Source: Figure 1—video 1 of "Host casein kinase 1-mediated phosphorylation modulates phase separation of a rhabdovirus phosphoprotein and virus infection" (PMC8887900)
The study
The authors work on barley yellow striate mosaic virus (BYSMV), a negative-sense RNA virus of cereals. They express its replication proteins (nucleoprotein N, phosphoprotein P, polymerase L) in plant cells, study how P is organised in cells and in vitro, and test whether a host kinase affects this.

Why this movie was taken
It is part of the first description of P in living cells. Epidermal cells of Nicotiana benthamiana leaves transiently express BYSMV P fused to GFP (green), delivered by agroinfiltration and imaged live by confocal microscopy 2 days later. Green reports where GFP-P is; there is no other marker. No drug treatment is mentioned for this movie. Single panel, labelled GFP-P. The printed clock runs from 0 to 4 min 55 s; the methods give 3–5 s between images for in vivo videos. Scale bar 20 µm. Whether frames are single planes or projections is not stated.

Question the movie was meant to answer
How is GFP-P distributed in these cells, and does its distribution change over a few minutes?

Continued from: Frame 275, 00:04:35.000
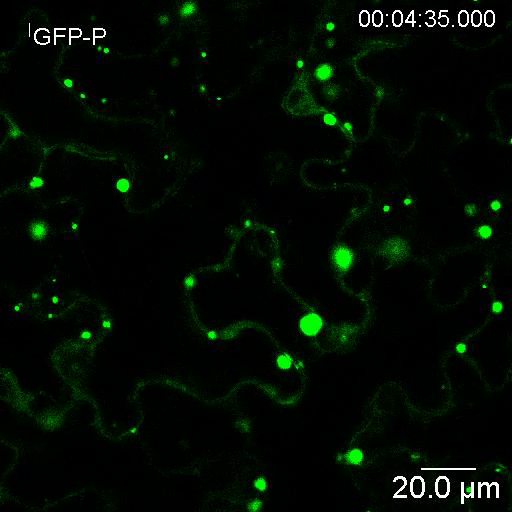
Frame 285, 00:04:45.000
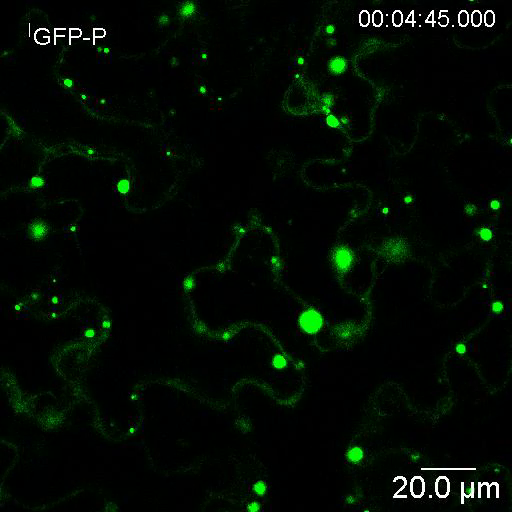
The cells bring several P bodies together at the bottom of the upper cell's cytoplasmic ring, setting up another fusion test. Two specks appear beside the sphere by 4:40. By 4:45 a soft body probably shifts about 3 µm to join them, leaving a short chain that touches the sphere, which looks drawn out toward it. Liquid bodies could be starting to coalesce, but the lobes remain distinct and overlap is possible. The neighbour on the sphere's other side closes from about 7 to 4 µm while dimming, so it is probably shifting in depth.

The strand's larger body moves about 4 µm by 4:40, then slows to about 1.5 µm in 5 s, staying round, as with intermittent actomyosin transport.

At the lower right, a satellite vanishes beside a sphere by 4:40. A faint body farther along, sharper by 4:45, suggests escape at 1–2 µm/s rather than absorption. The far-left doublet has lost its notch and measures about 4.5 by 3.6 µm, against 5 by 3 µm at the start. Slow merging is possible, but its earlier lapse into an oval reversed, and turning in depth would shorten it too. The largest body drifts about 1 µm.

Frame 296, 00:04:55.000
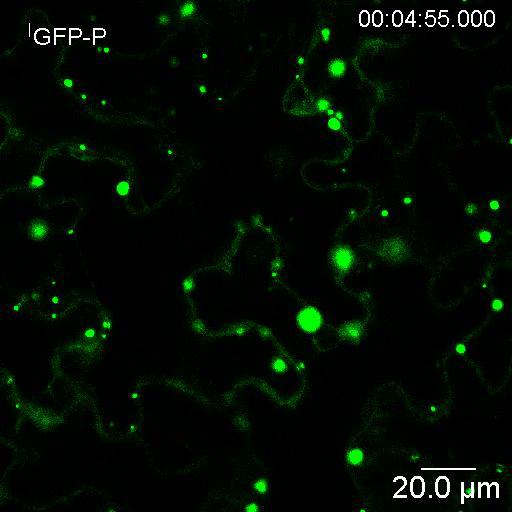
The upper cell's fusion test ends unresolved: its P bodies stay a chain, with distinct small bodies between the sphere and the soft body, which is now sharp and still about 8 µm from it, centre to centre. The sphere is rounder, so it may have absorbed a speck, but lost overlap is equally plausible. On the central lobe, a small body slips about 5 µm past a softer one at roughly 0.5 µm/s without being captured, probably on streaming cytoplasm at another depth.

Beside the largest body, the diffuse mass regains a bright core by 4:55, most simply P returning to focus. In the lower right, a small body appears by 4:50, too abruptly to separate delivery from refocusing. The far-left doublet is now nearly as wide as long, so slow rounding cannot be ruled out.

Over these five minutes, the cells keep P in persistent bodies and a dilute pool, continually redistributed, probably by actomyosin. The speck that rounded into the largest body is the best evidence for liquid behaviour; the early teardrop is weaker, since it lengthened before rounding. Most contacts did not fuse, and molecular exchange would need a test such as photobleaching.

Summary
These leaf epidermal cells hold GFP-P in two pools throughout: a faint one in the thin cortical cytoplasm and a concentrated one in bodies from specks to spheres several micrometres wide. (These are bodies of viral P, not host processing bodies, from which they were distinct in PMC7105381.) Streaming, probably actomyosin-driven, repositions many along lobed walls and strands, often in starts and stops at about 0.4–2 µm/s, perhaps 3 µm/s if identities are right. Others hardly move.

Two sequences look like fusion. At 25–60 s a small body meets a 7 µm sphere and the outline ends round, but it lengthens at 35 s before shortening and returns to its earlier size. At 3:40–4:00 a speck reaches the largest body, becomes a shrinking point and disappears as that body rounds, though the body is then changing depth. Most other contacts do not join: the left cell's pair parts by 1:35, its apparent merger at 2:45–2:50 gives way to a small body above haze, the lobe-tip cluster of 4:00–4:10 disperses, and a satellite sits on a left-hand sphere from about 1:10 to 3:30 as a bump. The cytoplasm also remodels, with a strand at 3:45 and a ring at 4:15.

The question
The movie clearly answers how GFP-P is distributed: many roundish bodies above a dilute cytoplasmic pool, seen at 0:00 and still at 4:55. It also clearly shows the distribution changing, because bodies change place within seconds. It cannot show a shift between the pools. The visible cytoplasmic layer grows by roughly half at almost constant brightness, more likely from cytoplasm entering the plane than from release of P, and the saturated bodies cannot be weighed.

It only partly shows whether the bodies are liquid, because saturation and unknown depth prevent proof that P was conserved. Disappearances mostly look like transport or focus loss. This movie says nothing about molecular exchange; in the paper's in vivo bleaching movie, a granule about 2 µm wide regains most of its signal in about 35 s. Fusion and division of GFP-P granules were also reported for a related virus in these leaves (PMC12366689).

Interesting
1. P bodies pause and run, and neighbours sometimes travel in opposite directions (upper-left cell at 3:30). I am confident about the movement, moderately about its cause. In earlier work latrunculin B abolished movement of bodies containing this P and the host protein CCR4 (PMC7105381). The speeds match this plant's organelles (0.6–1.5 µm/s) and fastest myosin compartment (about 3 µm/s), and tracer inclusion bodies moved like organelles (PMC4591342), so P bodies need not bind motors. Dominant-negative myosin XI tails with actin markers would test this here.

2. Contact rarely yields quick fusion. The far-left doublet goes from about 5 by 3 µm to nearly as wide as long over five minutes, which could be slow merging or turning in depth. Walls, depth offsets or slowly merging surfaces could explain the rest. In the paper's in vitro fusion movie, one joined pair rounds within about 12 s while other neighbours stay apparently touching for minutes, so failed contacts do not disprove a liquid. Fast z-stacks with a plasma-membrane marker would separate these explanations.

3. The largest body drifts about 5 µm between 1:35 and 4:55, while the nearby 7 µm sphere keeps its place, so this is not whole-field drift. Its outline narrows from about 9.5 to 7.5 µm by 4:15 and widens again to about 9 µm, suggesting movement in depth. It could be a nucleus containing GFP-P, but the speck's apparent uptake favours a giant P body. The drift is certain, the identity not. A histone-RFP marker and unsaturated imaging would decide.

